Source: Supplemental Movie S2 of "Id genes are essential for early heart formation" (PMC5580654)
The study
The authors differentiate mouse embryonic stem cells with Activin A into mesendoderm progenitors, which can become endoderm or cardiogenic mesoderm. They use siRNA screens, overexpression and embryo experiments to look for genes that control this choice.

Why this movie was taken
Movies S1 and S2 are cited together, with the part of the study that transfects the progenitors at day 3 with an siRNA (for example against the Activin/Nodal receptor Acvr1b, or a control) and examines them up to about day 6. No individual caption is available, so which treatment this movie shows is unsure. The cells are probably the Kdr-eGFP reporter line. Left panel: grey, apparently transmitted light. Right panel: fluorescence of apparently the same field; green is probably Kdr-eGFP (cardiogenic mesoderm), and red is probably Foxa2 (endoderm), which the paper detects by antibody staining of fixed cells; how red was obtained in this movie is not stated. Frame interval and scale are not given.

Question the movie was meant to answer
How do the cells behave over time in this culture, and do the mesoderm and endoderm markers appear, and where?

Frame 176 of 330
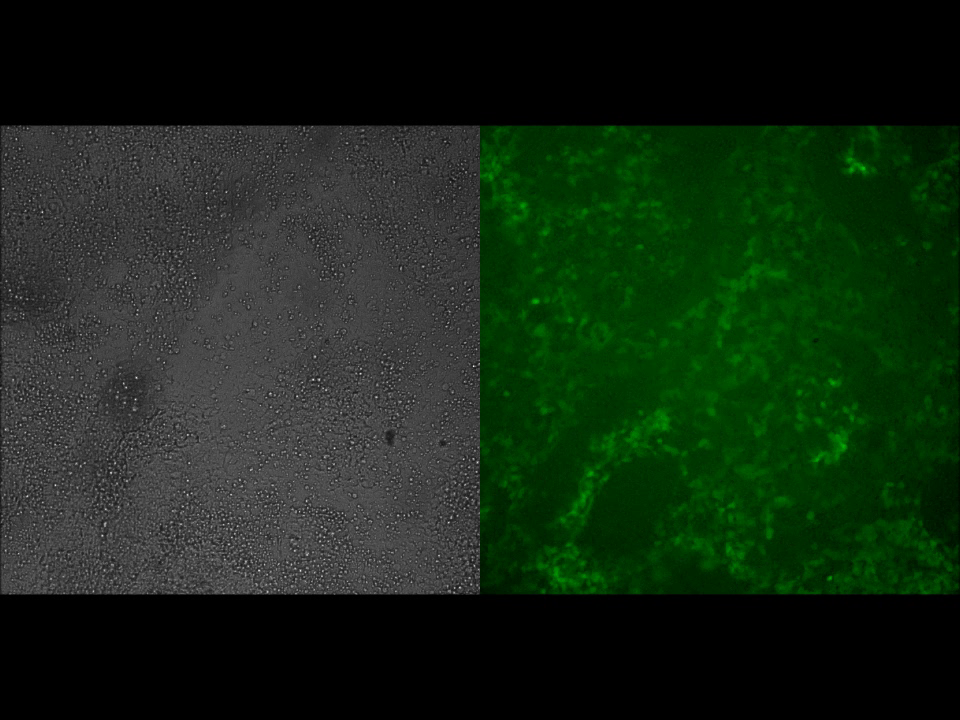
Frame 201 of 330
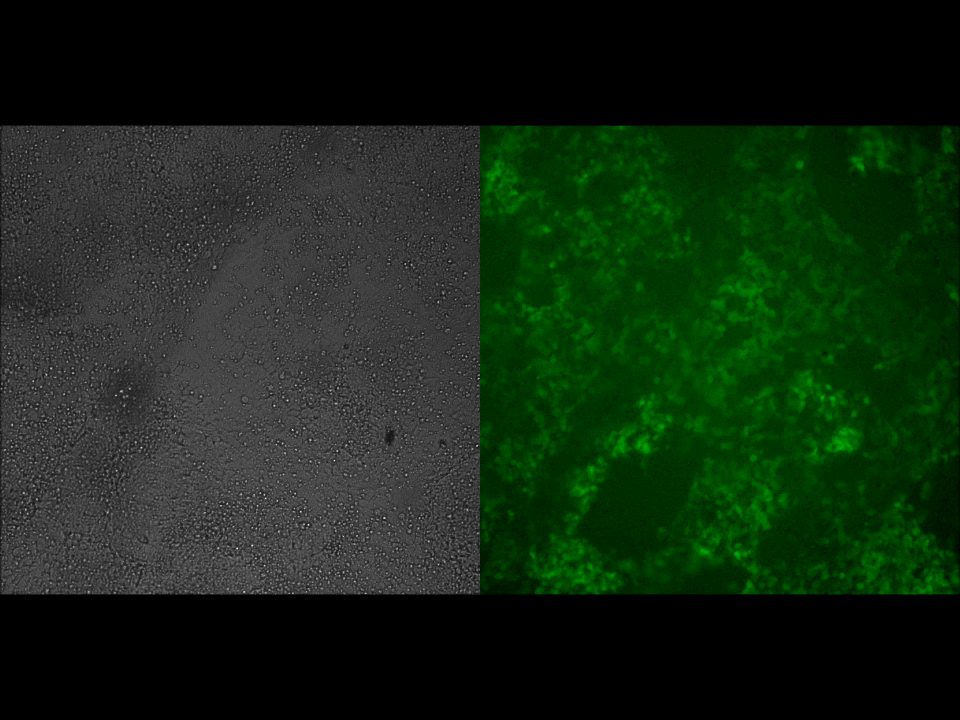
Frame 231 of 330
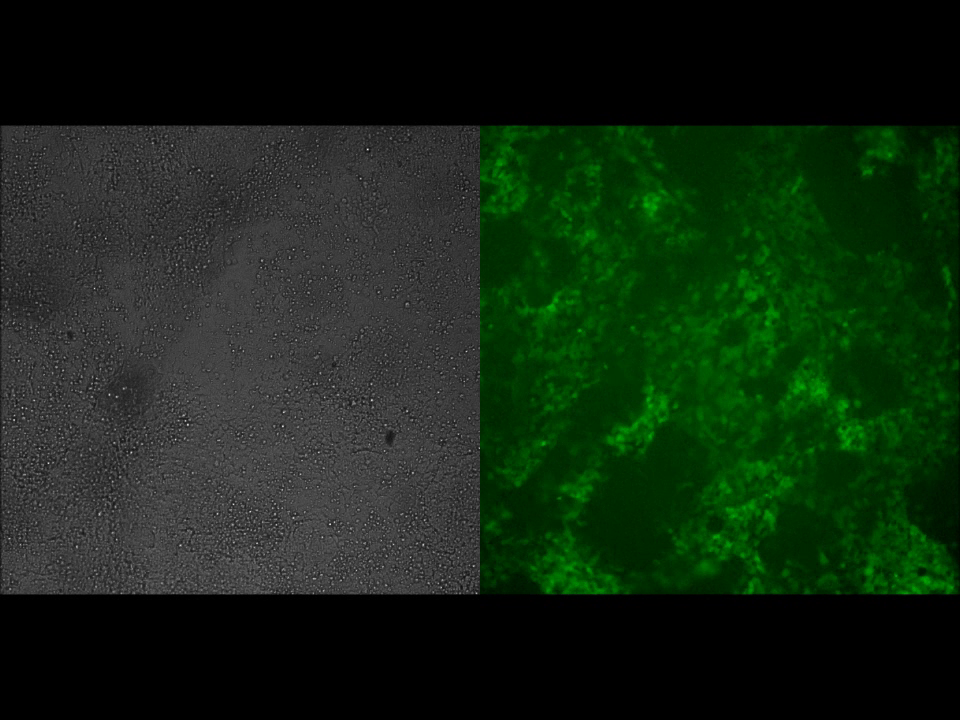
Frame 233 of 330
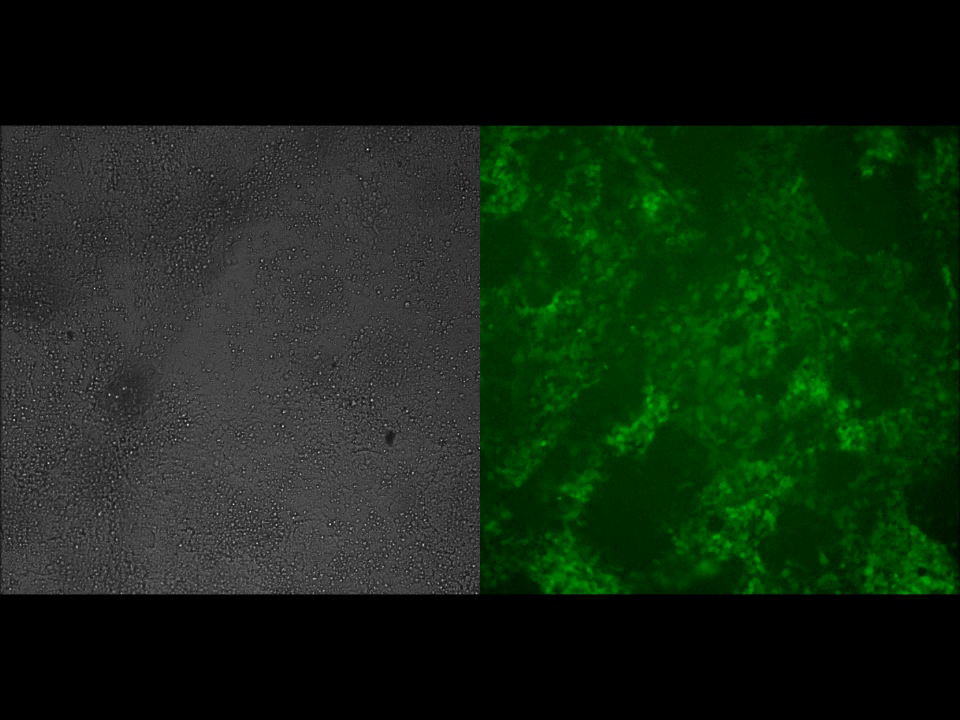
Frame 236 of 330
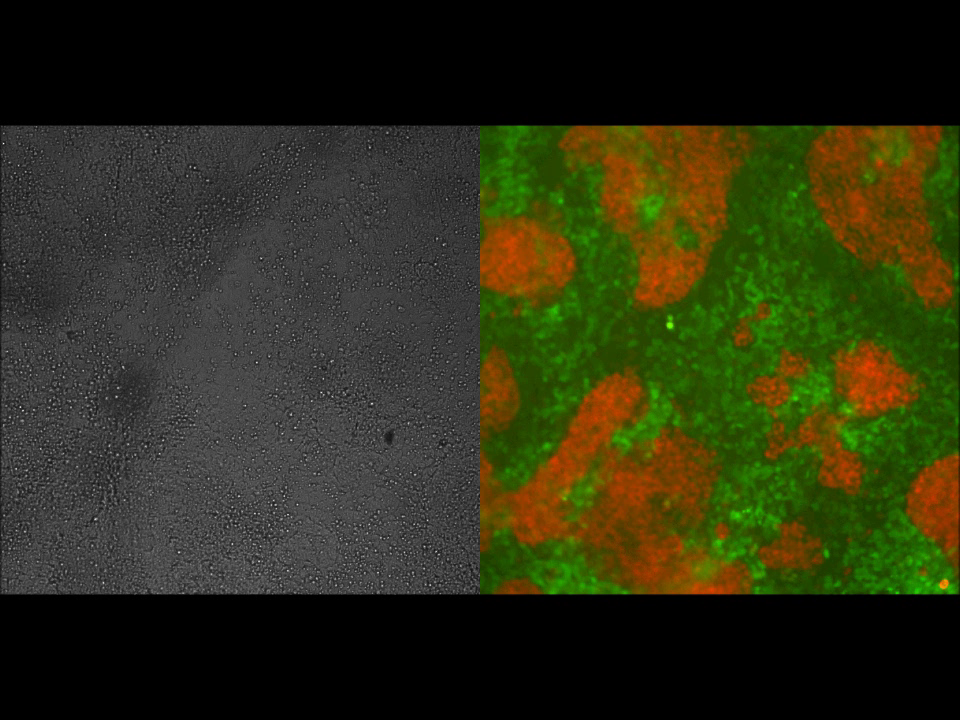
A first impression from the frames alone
Tiny round holes in the mesoderm appear late and coincide with miniature Foxa2 islets. Seen: small round dark gaps are clear by about frames 222-231, one in the upper-central mesh and one in the territory to the right of the lower-central domain. In the Foxa2 picture, small rounded Foxa2 clusters lie at almost the same places, allowing for a slight shift. An earlier note left open whether such gaps were lumens. For these two, endoderm islets are the better reading. Inference: very small endoderm groups can exclude mesoderm and round up, either by late sorting of scattered endoderm cells or by late local conversion. This would make sorting visible down to a few cells.

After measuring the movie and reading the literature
Tiny mesoderm gaps are small endoderm islets
In one field of stem cells forming early heart tissue, the three clearest small dark holes in the green mesoderm are filled with endoderm marker when the dish is stained, and all three were already detectable several pictures before the end of filming, but other small gaps contain no endoderm.

What cannot be tested comes first. There is no live Foxa2 marker, no z-section and no second mesoderm-rich movie, so how the islets form is open, and all counts come from one field.

The movie ends with a stained picture of the same field (live to frame 235, stained 236-330). Its green fits the last live green at a shift of 4 px right and 3 px down (correlation 0.66, flipped 0.08-0.11). After that shift, the sites named by the reader hold three islets: A and B in the upper-central mesh, C beside the lower-central domain. In 3 of 3, live Kdr is low (0.72, 0.73, 0.83 of the surround, null about 1.0; C is weak by this test after 12 comparisons) and red is highest at the centre. In the separate search for gaps without red, A and C are among the three deepest, and all three hold Foxa2. So endoderm is a better reading than an empty lumen for these three.

The rule is not general. Of 20 gaps found blind, 15 hold no Foxa2, and 7 of 12 small red components have no significant gap, mostly specks and one debris-like body. The enrichment is in deep gaps: 5 of 8 against 0 of 12 (p 0.0036), or 3 of 6 after strict exclusions (p 0.025).

The gaps are also not as late as stated. Against 150 tracked random points, C is dark in 10 of 10 pictures from 190, A in 8 of 9 from 195, and B in 7 of 11 from 185; none is separable at 165-180. C goes from ragged to round at similar area, as 1 of 150 null points does, but it was chosen after the fact and A and B do not show it. In A and B the inside stays level while the surround brightens or holds, which favours neighbours turning on Kdr around them. In C the inside itself darkens (64 to 43), so loss of Kdr there is not excluded.

The paper pictures the end state: Fig. 1G, the siAcvr1b condition, has many small round Foxa2 islets in a Kdr field, without comment in the passages read. Endoderm islands sorting from mesoderm are known in gastruloids (PMC9033300), and Foxa2 keeps endoderm epithelial (PMC8277579). What remains is a short earlier history for three islets in one field. Active sorting is a possibility, not a result.

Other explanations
1. Lumens or cell-free holes: for A-C 0.04, red peaks at the centre, but there are no z-sections. Open for Foxa2-negative gaps, e.g. panel (34,41), contrast 0.71, red 39-40 throughout.
2. Chance overlap: 0.03, against it a check placements, a check blind gaps (p 0.0036; 0.025 after the strict exclusion).
3. Kdr-positive cells converting to endoderm: 0.15. Tracked inside brightness changes little in A (60 to 57) and B (63 to 58) while the surround rises or holds (67 to 90; 70 to 76), so the gaps form mainly by neighbours turning on Kdr. In C the inside falls from 64 (frame 175) to 43 (235) with the surround about level (68 to 69), which goes against my reading for 1 of 3; falling background haze could also do this.
4. Active late sorting: 0.3. C rounds, but A and B were not shown to round; no cell is followed.
5. Small unconverted Kdr-negative clone with passive rounding: 0.5. Fits A and B; not tested directly.
6. Debris or shadow: likely enough for D (very black, red weak and off-centre by 2-3 px) that it is left out of the claim.

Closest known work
Nearest, PMC9033300 (opened, passages; eLife 2022): in mouse ES gastruloids endoderm arises from small islands of E-cadherin cells among T-Brachyury cells, with salt-and-pepper Foxa2 earlier, higher boundary tension, sorting and coalescence. Same: small endoderm islets within mesoderm. Differs: 3D with Chiron, other markers. Left as new here: only that 3 gaps in one flat Kdr culture precede the staining by 7-10 pictures, and 1 of them rounds.
PMC8277579 (opened, passages): Foxa2 keeps endoderm epithelial while mesoderm undergoes EMT; a possible mechanism, not tested here.
PMC5580654 (source, opened): Fig. 1G shows the endpoint pattern.
PMC3925315 (not opened, search abstract only): E-cadherin-based sorting in embryoid bodies.
Colas et al. 2012, cited for the method, was not found in searches and was not read.

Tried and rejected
'Every gap is an islet': rejected, 15 of 20 gaps lack Foxa2. 'Every small red spot is a gap': rejected, 7 of 12 are not. 'Gaps first appear at 215 or later': rejected for A-C, which are detectable by 185-200. 'B visible from 175': my own eye reading, not supported by the matched-disc null before 185 (p 0.14 at 175); the first, smaller disc never separated B. D as an islet: set aside as possible debris. Conversion: not rejected for C (inside 64 to 43). Cell number per islet: the nuclear-spacing estimate failed (no autocorrelation peak), so 'a few cells' is not measured. A as a rounding islet: shape fluctuates (solidity 0.59-0.92), not claimed; B likewise. Red threshold: A and B merge at threshold 75 and are separate at 81.5-100 with contrast 0.71-0.76; C stays 0.81-0.83.

